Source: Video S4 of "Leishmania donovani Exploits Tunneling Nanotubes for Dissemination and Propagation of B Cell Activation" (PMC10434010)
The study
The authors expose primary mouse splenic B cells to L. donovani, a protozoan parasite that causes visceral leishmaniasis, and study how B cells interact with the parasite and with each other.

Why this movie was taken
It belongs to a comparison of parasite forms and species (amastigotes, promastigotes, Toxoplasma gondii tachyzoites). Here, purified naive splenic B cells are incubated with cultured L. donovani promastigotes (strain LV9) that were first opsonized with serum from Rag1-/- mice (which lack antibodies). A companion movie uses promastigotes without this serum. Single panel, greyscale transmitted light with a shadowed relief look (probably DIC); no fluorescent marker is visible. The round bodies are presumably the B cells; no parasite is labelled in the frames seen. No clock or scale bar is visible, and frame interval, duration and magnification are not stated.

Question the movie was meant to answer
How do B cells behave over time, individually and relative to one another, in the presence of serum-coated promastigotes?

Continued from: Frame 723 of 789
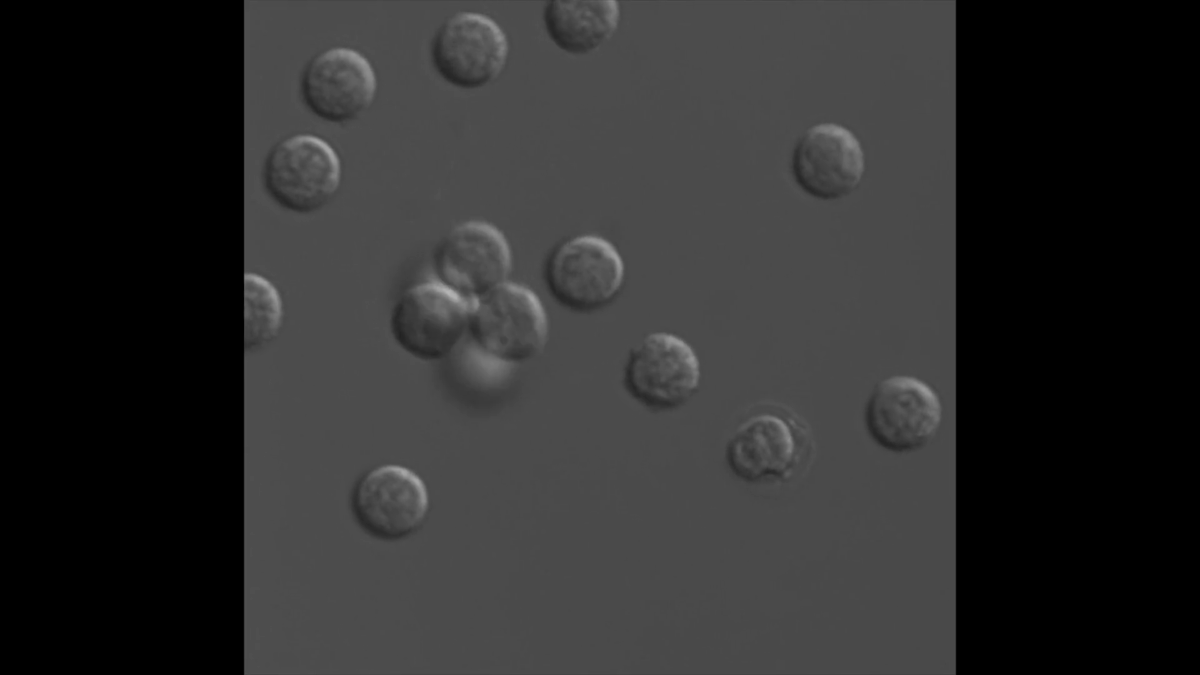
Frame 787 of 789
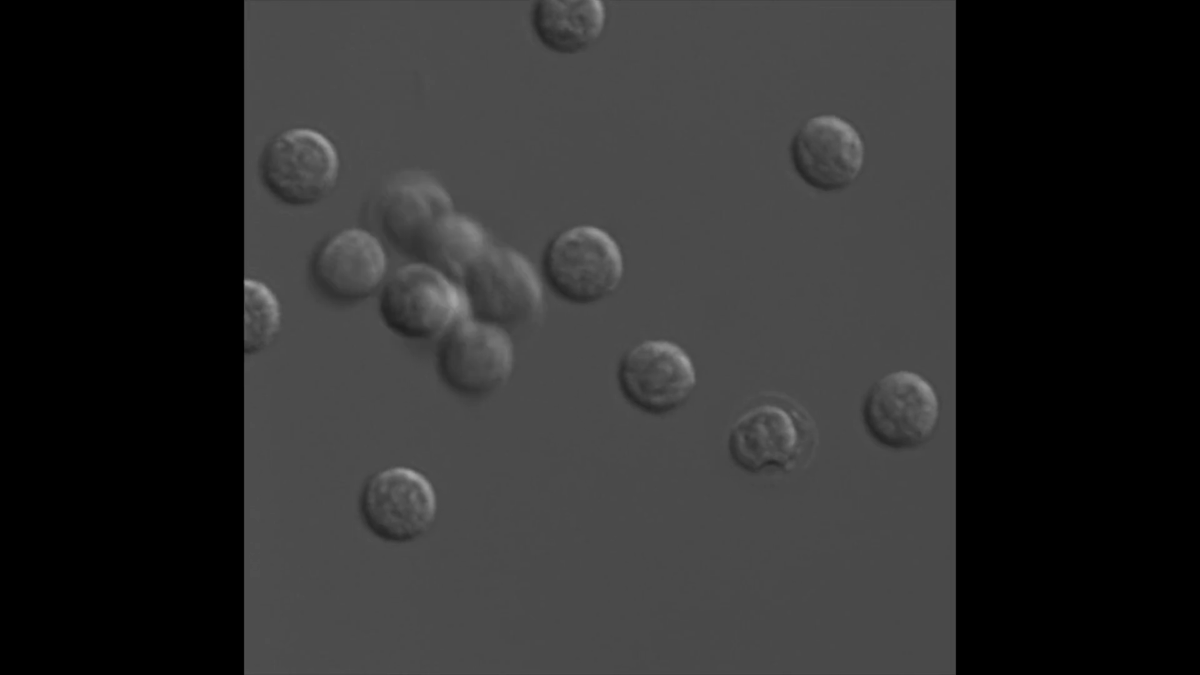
The promastigote probably captures two more B cells with its flagellum, after a stretch in which its cluster only held together. A free B cell beyond the flagellar side tips out of focus, is drawn in over a few cell diameters and comes back into focus against the upper clustered cells. A second free cell then jumps nearly two diameters within the last step and ends as a doubled blur above the cluster, while the first is shifted outward, leaving a gap. Identities in this fast exchange are tentative, but it resembles the earlier swap, so the first capture may already be loose.

Both cells stay round and the adjacent right-hand B cell barely moves, arguing against crawling and bulk flow; reach of the flagellum seems to matter more than nearness. A faint streak near the first cell's path fits a flagellum, but contact is unresolved.

Four core B cells remain grouped around the parasite; rings over the left one suggest the fifth overlaps it. Aggregation here looks parasite-driven, with stable holding near the body and reversible capture farther out; the receptor remains unknown.

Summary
One promastigote probably assembles and moves the B cell cluster, with its beating flagellum as the motor and the B cells as largely passive cargo. At frame 1 the B cells are round and mostly separate. By frame 97 a cluster of at least five, with a slender parasite among them, has tumbled into the field. Between frames 125 and 365, outer B cells are caught, swung in and out of focus and sometimes lost, while the hub cells stay beside the parasite body. Five B cells are packed together by about frame 391 and stay together through a quieter period to about frame 623; the cluster then turns, and near frame 657 it is suddenly hauled toward the flagellar side. It regroups by frame 675 and is quiet again until about frame 713, with four or five core cells probably retained, and two more B cells are drawn in by frame 787. Complement fragments bound by CR2 could provide the grip, but the movie does not identify the receptor, and C3 coating may be sparse without antibody, since natural IgM starts C3 deposition on promastigotes in human serum [PMC2903471]. Frame intervals are unknown, so real speeds cannot be given.

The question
Partly answered. Individually, the B cells remain round, with no clear leading edge or uropod, and most away from the parasite only drift. Relative to one another, they aggregate around a promastigote: frames 203, 337 and 525 show the parasite among grouped B cells, and frames 659–787 show the group moving, holding together and gaining cells. Aggregation is local, because B cells beyond the parasite's reach stay single, and close neighbours do not reliably join. The movie cannot show whether serum caused this. In the study's other greyscale promastigote movie, probably the one without serum, B cells also stick to promastigotes and sit in groups, so serum is probably not strictly required; one field of each cannot compare how strongly. Nor is it clear whether B cells also bind each other directly. The cluster existed before it entered view, and only one parasite is recognizable.

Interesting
1. B cells collect around the parasite's presumed flagellar end, while its tapered rear projects free (frames 337, 525). Ligands or deposited complement may be concentrated there, or beating may simply raise encounters. Confidence is moderate: the filament lines up with the parasite and shows a free end (frames 391–453, 597), but a thin B cell-derived tether is possible where it meets a captured cell, because another movie of the study shows thin strands near a parasite carrying the label that outlines the B cells. Label flagellum, B cell membrane and C3, then compare live with immobilized or flagellum-deficient parasites.

2. Holding seems to come in two strengths: lasting near the body, reversible farther out (frames 251, 351–365, 391–579). Larger contact area, or B cell–B cell adhesion added to parasite binding, could explain this. One cell that had been swinging moved in steadily while the filament's free end showed beyond it (frames 365–391), so captured cells might travel toward the flagellar base. Confidence is moderate for the two strengths and low for the travel, since blur obscures some identities. Measure detachment forces and block CR2, the B cell receptor or LFA-1 separately.

3. Strong swinging gives way to a long quiet phase, then vigorous movement returns: image change around the cluster roughly halves between about frames 375 and 623 and peaks near frames 657–673. Cargo load might suppress beating, or the parasite might switch states independently, as *Leishmania* flagella switch between symmetric beats for swimming and asymmetric beats for turning [PMC7595685]. Confidence is moderate for the change and low for its cause, since single beats are not resolved. Image flagella at high speed with different numbers of attached B cells, using inert beads as a load control.

